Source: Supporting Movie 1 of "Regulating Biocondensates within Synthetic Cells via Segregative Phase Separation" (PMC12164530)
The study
The authors combine two kinds of liquid-liquid phase separation, in bulk solution and in cell-sized compartments, and ask how they affect each other. One is segregative: poly(ethylene glycol) (PEG) and dextran separate into PEG-rich and dextran-rich phases. The other is associative: poly-L-lysine (PLL) and ATP form dense droplets called coacervates.

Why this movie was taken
It belongs to the bulk experiments, with no cells, liposomes or lipid membrane. PLL (3 mg/mL), ATP (4 mM), dextran (12 mM) and PEG (12 mM) were mixed in buffer with 15% glycerol at about pH 6.3, so that both separations occur, and a 5 µL drop was put on a cover glass. There is an external fluid flow. Single panel, wide-field fluorescence; the green is most likely FITC-labelled PLL (the frames carry no channel label). The printed clock runs from 0 to 60 s over 61 frames, about 1 s apart. Scale bar 20 µm.

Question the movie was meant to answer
How do the coacervates move over one minute, relative to the domains of the surrounding polymer mixture?

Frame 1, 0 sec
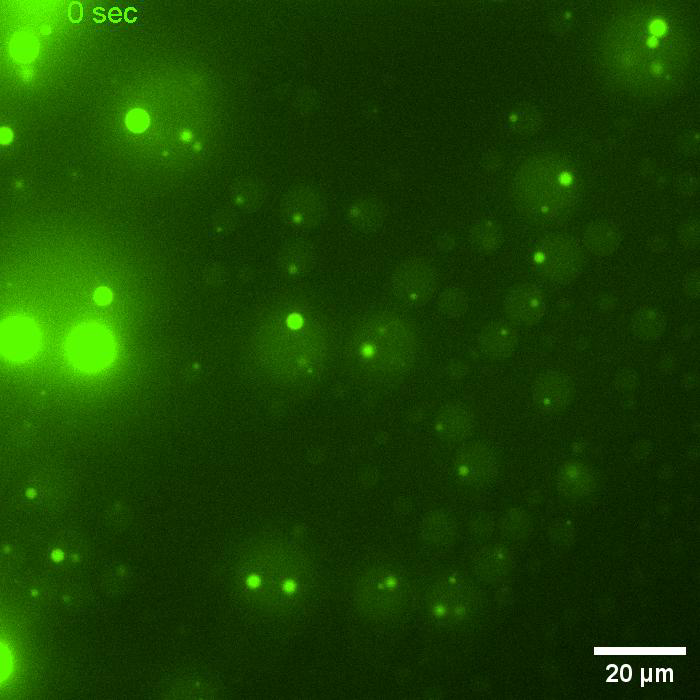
This cell-free mixture undergoes two phase separations at once. Positively charged PLL and negatively charged ATP attract each other and condense into coacervates, whereas PEG and dextran exclude each other and form two watery phases with very low interfacial tension. In related mixtures, coacervates often prefer the dextran-rich phase, so the domains here are probably dextran-rich droplets in a PEG-rich medium, although neither polymer is labelled. The movie tests whether coacervates travel with these domains under flow, move within them, or cross their boundaries, and whether those sharing a domain meet and fuse.

At time zero both separations are already well advanced. PLL, the probable source of the signal, is concentrated in compact round coacervates, from about 1 µm to roughly 11 µm across. Most lie within or against dimmer round domains about 5–18 µm wide, which suggests that these domains also take up a little dissolved PLL. Haze around the largest coacervates is partly out-of-focus light, so it cannot define a domain edge. Many coacervates sit off-centre, some apparently at the domain rim, which may reflect interfacial wetting, settling or drag. Larger domains tend to hold larger or several coacervates, consistent with domains merging and pooling their contents, but a single frame cannot show that history or any motion.

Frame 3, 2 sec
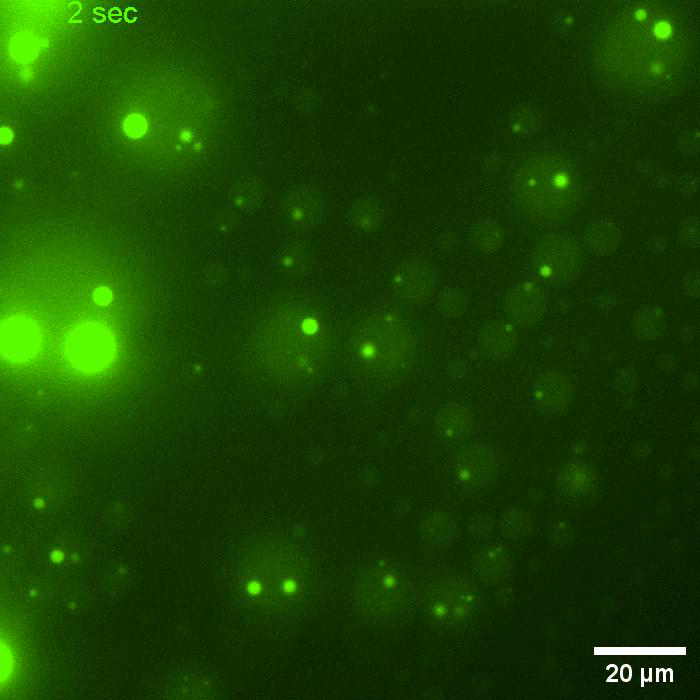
Coacervates are moving within their host domains, some along the margin and some straight through the interior, while the domains themselves barely shift. The large coacervate in the central domain travels about 3 µm clockwise along the upper rim. The small ones in the top right domain and the domain below it travel 6–7 µm in 2 s, both rising through the interior toward the upper or upper left rim. That is several times what Brownian motion should give droplets this size, so liquid flow is probably carrying them. These opposed directions inside and at the rim mean they are not simply swept downstream. One possibility is that external flow drags each soft boundary and sets up circulation inside, while interfacial wetting or confinement keeps the coacervates within their domain.

The response is uneven: several small coacervates move while larger neighbours in other domains hold still, perhaps because those have settled or sit in slower liquid. In the top right domain, a close pair separates without fusing; they may have overlapped only in projection. No coacervate clearly crosses between domains.

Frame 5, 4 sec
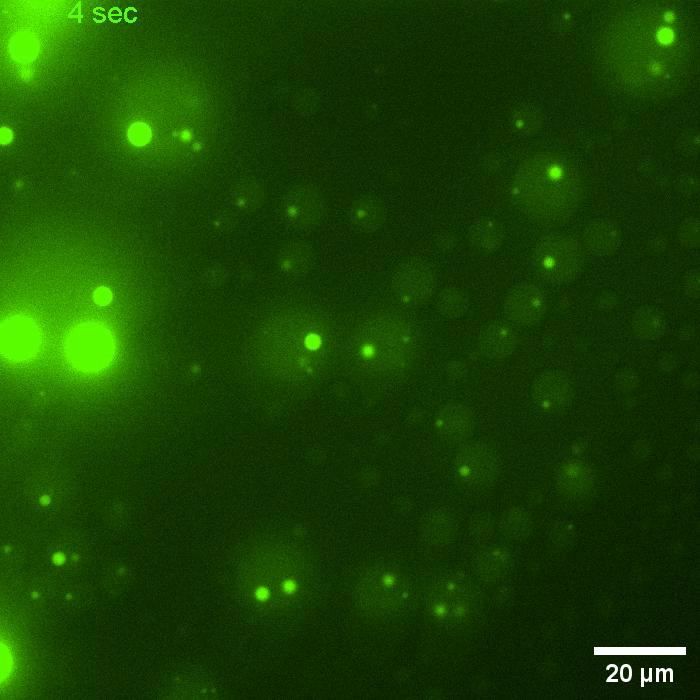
Liquid inside the domains keeps carrying the coacervates, now mostly along the inner margins, while the domains themselves stay almost in place. The large coacervate in the central domain slides another 3–4 µm clockwise, and a small one in the domain just to its right rounds the rim by about 6 µm. These paths continue in a consistent direction over successive seconds, which fits circulation better than random jitter.

In the domain below the top right one, two coacervates circulate in opposite senses. The small one has risen through the interior and now turns counterclockwise down the left margin, while the large one drops slightly at the right margin, swings inward and then rises, tracing a clockwise curve. Two counter-rotating cells side by side, with a shared interior return, would produce this. Rigid rotation of the whole domain is unlikely, because it would turn both the same way.

Small coacervates approach or pass large ones without fusing, notably in the top right domain and a lower one, perhaps at different heights. None clearly leaves its domain.

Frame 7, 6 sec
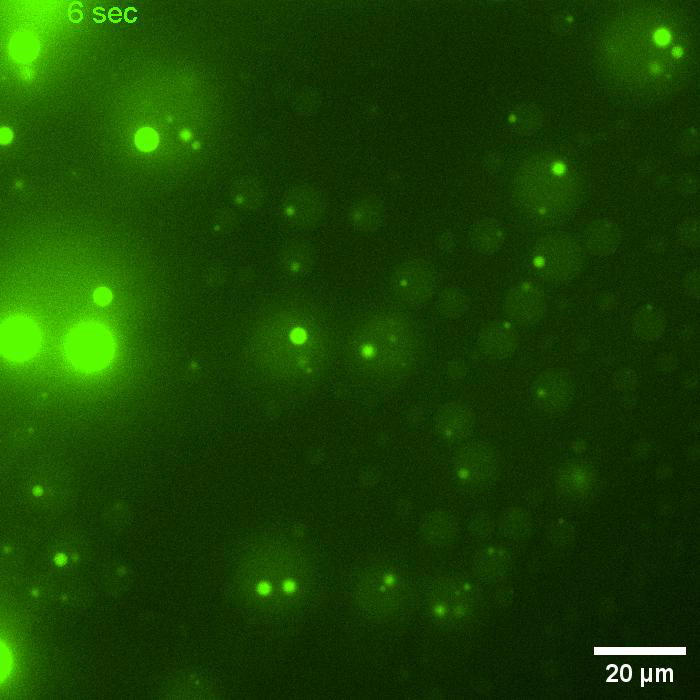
Recirculation now turns rim-borne coacervates back through their domains. The large coacervate in the central domain leaves the right side and moves about 3 µm inward, still curving clockwise, and a small one in the domain to its right also heads inward. Together with the small coacervates that crossed domain interiors in the first 2 s, this fits recirculating cells smaller than the domain, with outer flow and an interior return. Paired cells of this kind produce both senses of rotation, but the liquid itself is not traced.

Rim transport continues. In the top right domain a small coacervate travels about 8 µm clockwise past its large neighbour, and in the domain below a small one goes about 7 µm counterclockwise while the large one moves only about 1 µm, rounding the top of its own small clockwise loop. Some fade and blur as they move, probably leaving focus, so the circulation is likely three-dimensional.

Close passes still produce no clear fusion. The domains stay in place, and no coacervate clearly escapes. The largest ones, at the left, remain still, perhaps because they have settled.

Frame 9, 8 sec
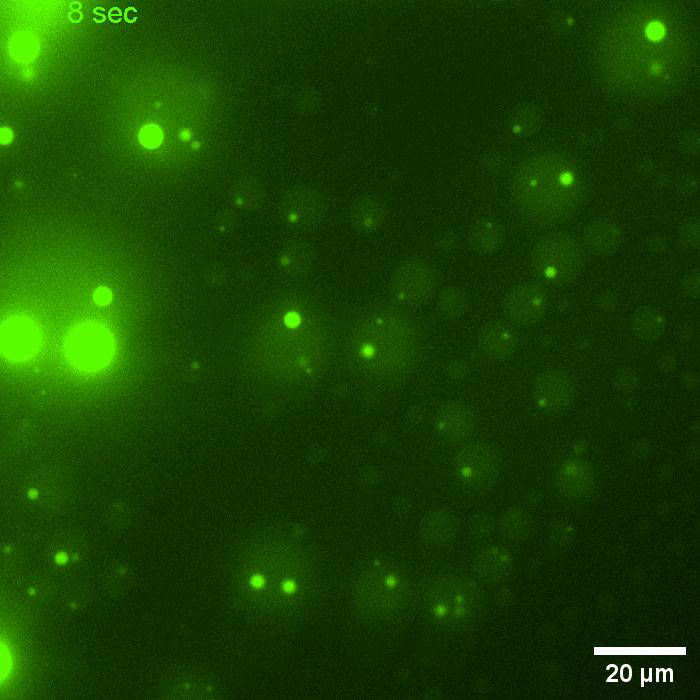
The two circulation cells inside each domain now show more clearly. Along the margins, many coacervates move in one shared direction, clockwise on one flank and counterclockwise on the other, while interior ones move the opposite way. In the central domain, the large coacervate turns back about 4 µm toward the top, and in the domain below the top right one, a small coacervate moves about 6 µm through the interior while the large one descends the rim. This fits external flow dragging the boundary and driving an internal return flow, so opposite rotation need not mean unrelated local shear.

In the top right domain, the large coacervate and a small neighbour converge, then appear as one slightly larger body. They probably fused within about a second, because PLL–ATP droplets are liquid, though overlap in depth remains possible. Circulation can thus bring confined coacervates together. The domains barely shift, and no coacervate clearly escapes.

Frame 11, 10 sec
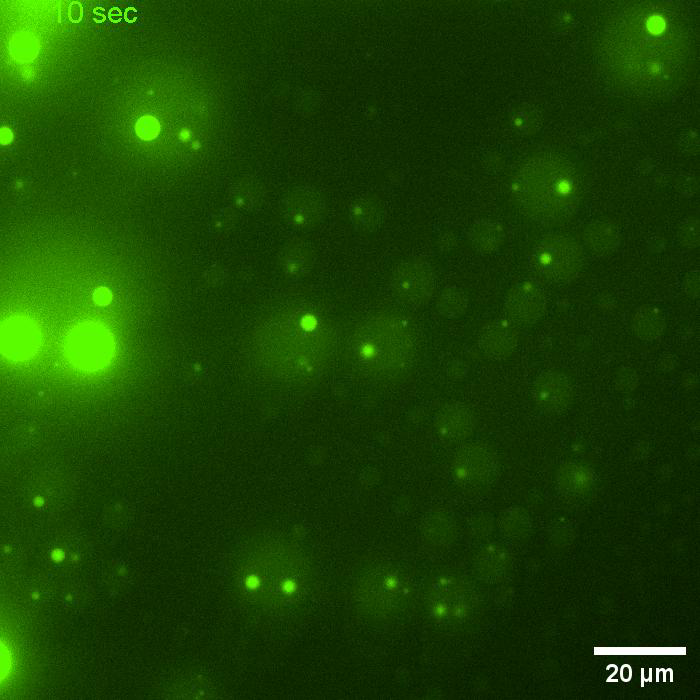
Recirculation within the domains continues, and the large coacervate in the central domain has closed a clockwise loop: by 8 s it was back near its starting point at the top, and it now travels about 3.5 µm along the upper margin toward the right side again. In the domain below the top right one, a small coacervate curves out of the interior and down the left margin while its large companion descends the right, supporting two counter-rotating cells with an interior return.

Size alone does not decide who moves. In the upper left domain a roughly 5.5 µm coacervate has gone down the left flank, across the lower part and now rises about 2 µm through the interior, a counterclockwise arc, while two smaller neighbours stay fixed. Those may be stuck to the glass, to which PLL readily adsorbs, or lie in slow liquid.

Close approach does not guarantee fusion: in a lower domain a small coacervate sweeps about 9 µm past a stationary larger one. The merged body at top right remains single, strengthening the fusion reading. The domains stay put, with no clear escape.

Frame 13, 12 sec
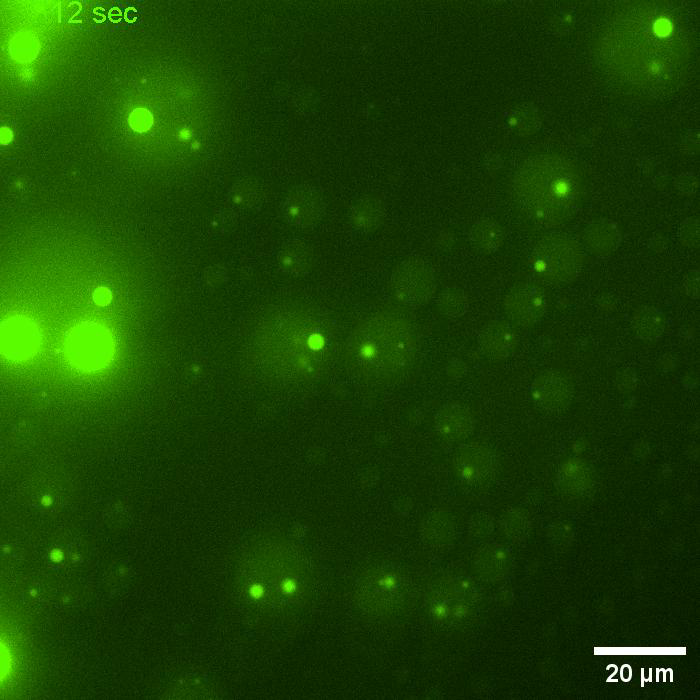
Recirculation has carried the large coacervate in the central domain right round: it drops about 4 µm back down the right margin, where its inward turn began, and is on its second lap, with a period of roughly 8 s. A closed, repeated path fits steady circulation driven at the boundary better than a passing disturbance. Coacervates in several separate domains share an axis, descending either margin while interior ones head up and left, which suggests that one external flow drives them all. In the domain below the top right one, a small coacervate rounds the lower left rim by about 8 µm. Its large companion, which had itself made about one small clockwise loop since the start, has now stopped near the right margin, shifting less than 1 µm. It may have touched down on the glass or entered slow liquid.

Circulation also promotes encounters. Two tiny coacervates in a small domain at the lower right converge and now appear as one brighter spot, probably fused, though overlap in depth is possible. In a larger domain to its left, a small coacervate sweeps beneath a larger one and ends beside it, still distinct. None clearly escapes.

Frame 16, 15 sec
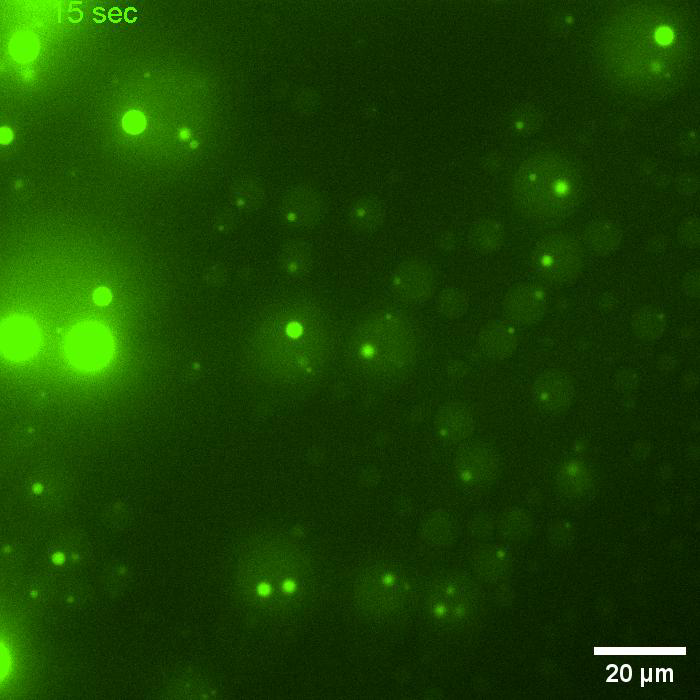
Recirculation has now repeated itself in at least three domains. The large coacervate in the central domain leaves the right margin and heads inward and up-left, about 5 µm in all, repeating its earlier turn and continuing its second lap. In the domain below the top right one, the small coacervate rounds the bottom and climbs back up-left through the interior, about 8 µm of net travel, closing a loop in roughly 7 s. The largest traveller, about 5.5 µm across in the wide upper left domain, also returned to its starting place after about 13 s, counterclockwise, and starts down the left flank again. The laps therefore differ between domains, perhaps because a wider domain has a longer circuit. Coacervates in several smaller domains also head up-left through the interior, supporting a shared driving flow.

Circulation brings coacervates together but can also part them. In the lower domain, the small coacervate that had ended beside a larger one is now nearly 4 µm away, so that contact did not cause fusion. To its left, two larger coacervates approach by about 2 µm, then stall, still distinct. The probable fusion product in the small lower right domain stays single. None clearly escapes.

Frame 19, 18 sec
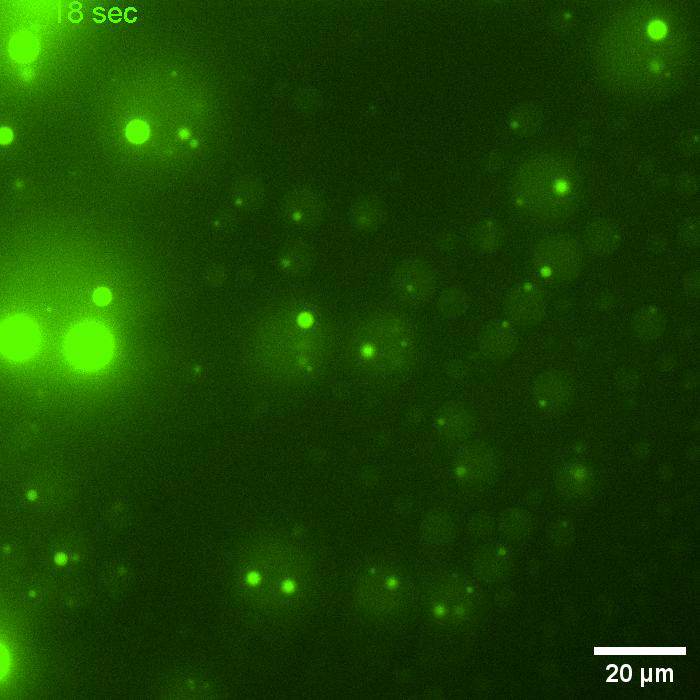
Steady circulation keeps carrying coacervates round their domains, and it now recurs on regular periods. The large coacervate in the central domain completes its interior passage, reaches the top and turns right along the upper margin, where it was about 8 s earlier. In the domain below the top right one, the small coacervate again leaves the interior and descends the left rim, about 7 s after its previous pass. These repeats strengthen the case for sustained external driving, while its large companion, still fixed, is probably adhered or in slow liquid.

Close contact again fails to guarantee fusion. In a lower domain, a small coacervate swings clockwise beneath a larger one, touches its left side in projection and goes on to the upper left, about 8 µm from its start. It therefore circles its neighbour instead of merging with it. To its left, the pair that had stalled separates from about 6 to 8 µm as one member moves off. Circulation thus parts neighbours as readily as it gathers them. No coacervate clearly escapes.

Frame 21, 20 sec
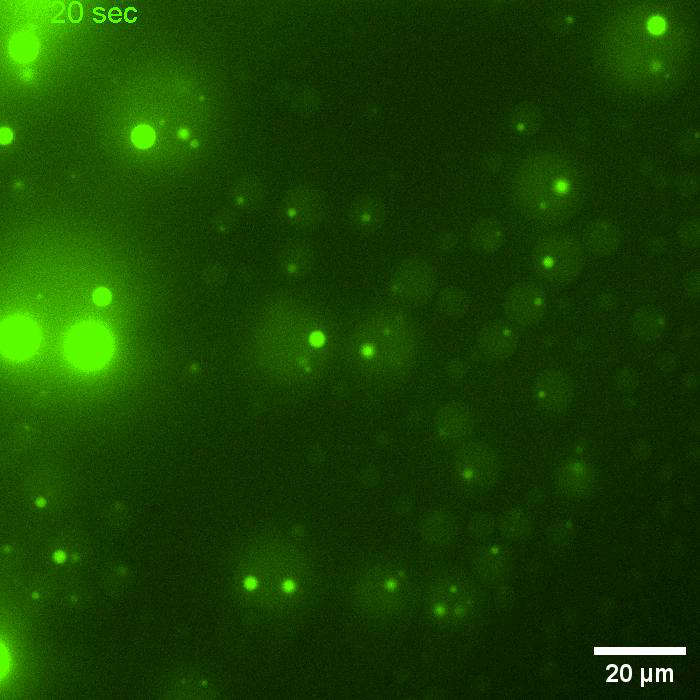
The circulation stays periodic. The large coacervate in the central domain drops about 5 µm down the right margin, where it also was about 8 s and 16 s ago, so the external driving has been nearly steady over two laps. In the domain below the top right one, the small coacervate rounds the bottom toward its inward turn, about 5 µm, again on schedule.

The upper left domain now shows both halves of the flow: a tiny coacervate sweeps about 8 µm clockwise along the upper right margin while a fainter one rises about 6–7 µm through the interior, between the large coacervate and the stationary pair. The large one moves a little under 2 µm, slowly rounding the foot of its left-flank descent on a second counterclockwise lap. It is carried by the flow like its tiny neighbours, though more slowly here than they are.

In a lower domain, a small coacervate arcs about 6 µm over the top of a larger one without fusing. Two coacervates in mid-field domains dim near the left margins, probably leaving focus, as expected for three-dimensional flow. No coacervate clearly escapes.

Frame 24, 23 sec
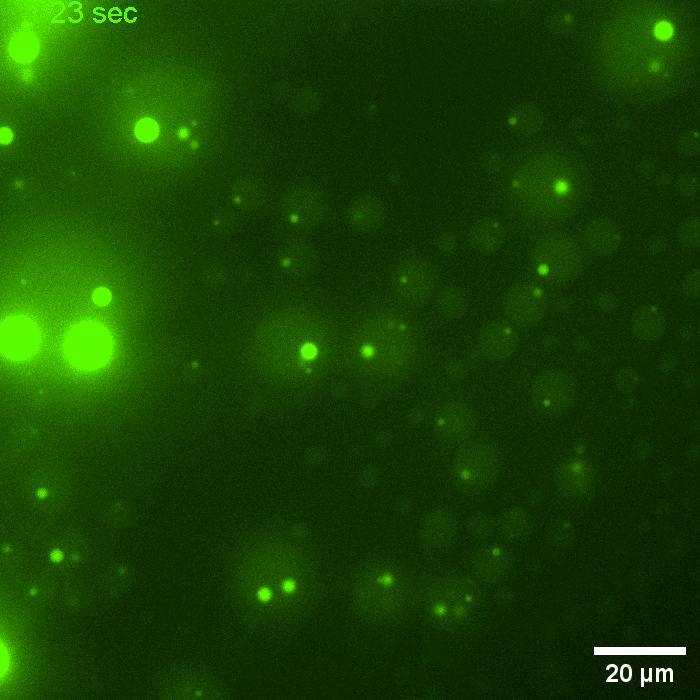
The driving flow continues, but the large coacervate in the central domain now breaks its rhythm. It leaves the right margin about 1.5 µm lower than on earlier laps, meets a faint, out-of-focus coacervate that has sat fixed in that part of the domain since the start, and slows to well under 1 µm/s. By its roughly 8 s cycle it should already be well into the interior. The two now look joined in a teardrop, so the resident body is probably holding the traveller, although overlap in depth is possible. In the domain below the top right one, the small coacervate keeps circulating and rises about 7.5 µm through the interior to the left margin.

The two mid-field coacervates that had dimmed near their left margins brighten again and head up-left through their domains, one after first sweeping round the bottom. They had therefore probably shifted in depth, not escaped, which supports three-dimensional circulation within a closed boundary.

In a lower left-of-center domain, the mobile coacervate again nears its fixed partner, from about 8.5 to 5.7 µm, without contact. In the domain to its right, the small coacervate loops beneath the larger one and now touches its left side in projection, with no fusion shown.

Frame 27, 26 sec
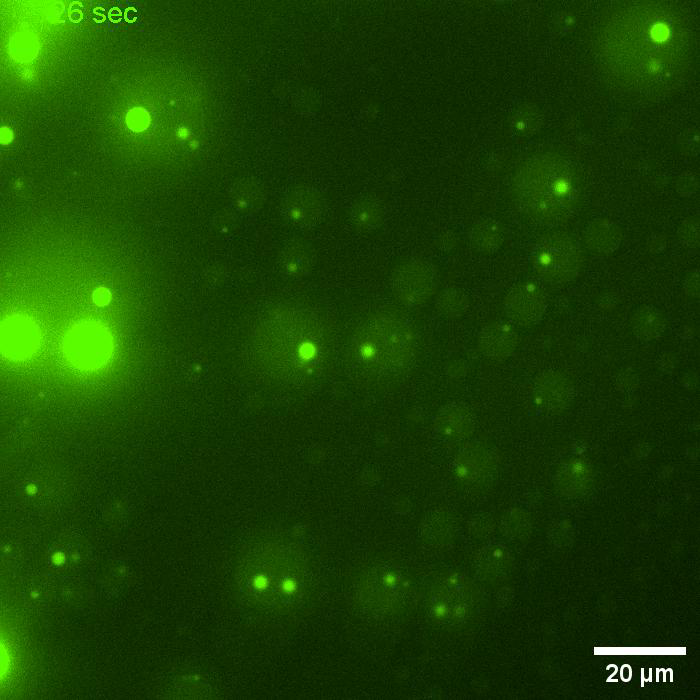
Boundary-driven circulation still turns small coacervates back into their domains, but the large one in the central domain has been captured. It shifts less than 0.5 µm when its roughly 8 s cycle predicted an interior passage, and it keeps a teardrop outline with the faint resident coacervate it met about 4 s ago. That body was fixed throughout, so it is probably attached to the glass and now anchors the larger one. The external flow has clearly not stopped, because a fainter body still drifts past in the same domain.

In the domain below the top right one, the small coacervate descends from the left margin, rounds the bottom and turns inward. Another in the domain beneath it makes the same turn, up-left from the lower rim. In the upper left domain, the large coacervate (about 3 µm) and a tiny one (about 6.5 µm) head up-left past the stationary pair.

In a lower domain, the small coacervate that touched a larger one's left side has gone over its top and now lies on its right, still separate, so it is circling its neighbour. To its left, the mobile coacervate comes within about 5.5 µm of its fixed partner, then moves away. None clearly escapes.

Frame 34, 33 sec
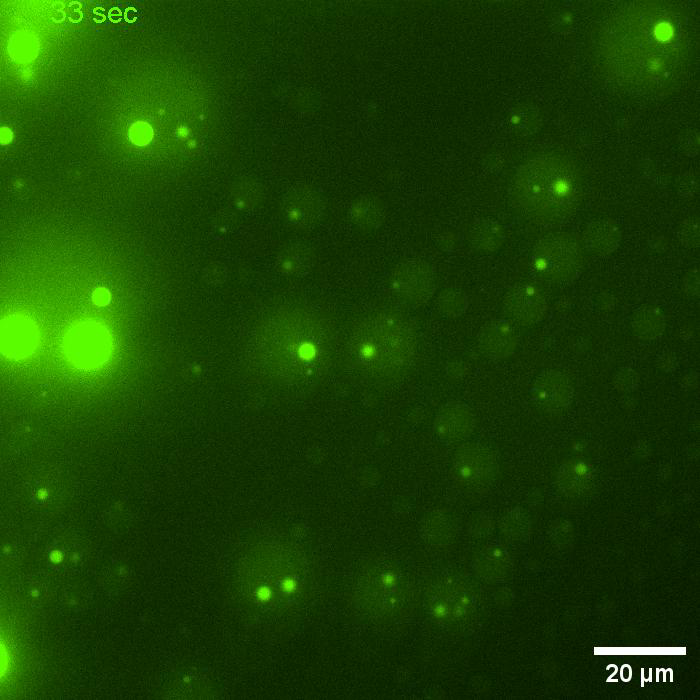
The external flow still drives circulation, so the stall in the central domain is local. The large coacervate there stays fixed, and its teardrop outline has become round, with the bulge disappearing at about 30 s. It is now about 3.9 µm across, against 3.5–3.8 µm while it circulated. It has therefore probably fused with the resident coacervate that caught it, slowly enough to leave a visible bulge for some 7 s, and the product stays anchored. Overlap in depth cannot be fully excluded. A faint body now appears against its left side as it drifts by, so liquid there still moves.

The upper left domain supports two counter-rotating cells in one compartment. Its large coacervate closes a second counterclockwise lap at about 27 s and heads down the left flank again, ending about 3 µm lower. One tiny coacervate rounds the upper right margin clockwise, and another follows the large one's cell round the lower margin and up through the interior. That tiny one needed about 12 s for its last lap, close to the large one's 14 s, so the slow lap belongs mainly to the flow there.

In the lower left-of-center domain, the mobile coacervate loops counterclockwise, moving about 8.5 µm from its fixed partner, then back to about 6 µm. No coacervate clearly escapes.

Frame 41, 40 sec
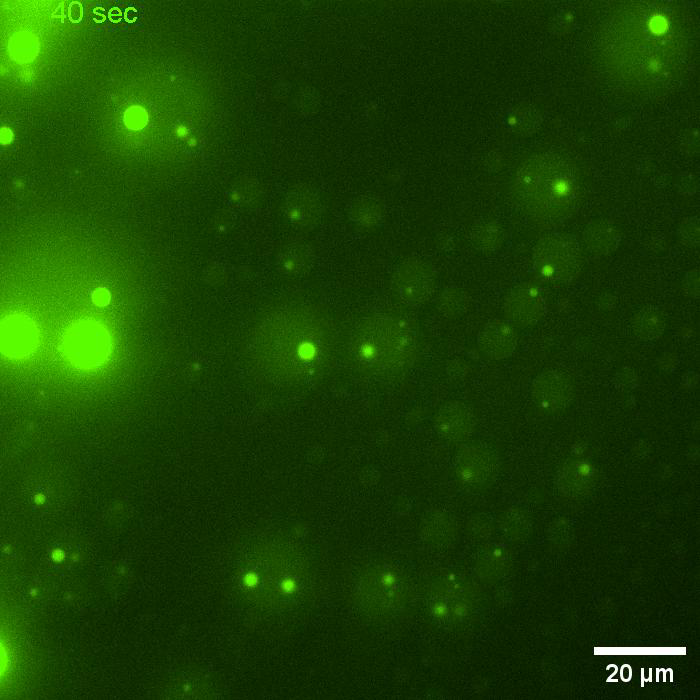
Circulation still carries even the largest mobile coacervates round closed paths, but the lap time is not shared by all. In the upper left domain, the roughly 5.5 µm coacervate lingers for about 2 s at the foot of its left-flank descent, then rises about 3.5 µm up-left through the interior, keeping a counterclockwise lap of roughly 14 s. The coacervate just below the domain with the fixed large one needs only about 5.5 s. Lap time follows domain width: about 4–5 s in domains 8–10 µm wide, 6–7 s at about 13 µm and 9–10 s at about 15 µm. Longer circuits under one shared external flow would explain this trend better than coacervate size.

The large coacervate in the central domain has now stayed put for some 16 s. A faint, defocused body briefly appears in that domain's left half, moving up-left after passing close to it, so liquid still moves around it and the stop is a local attachment.

In the lower left-of-center domain, the mobile coacervate nears its fixed partner to about 5.7 µm, then is carried off to 8.4 µm. I see no clear fusion or escape.

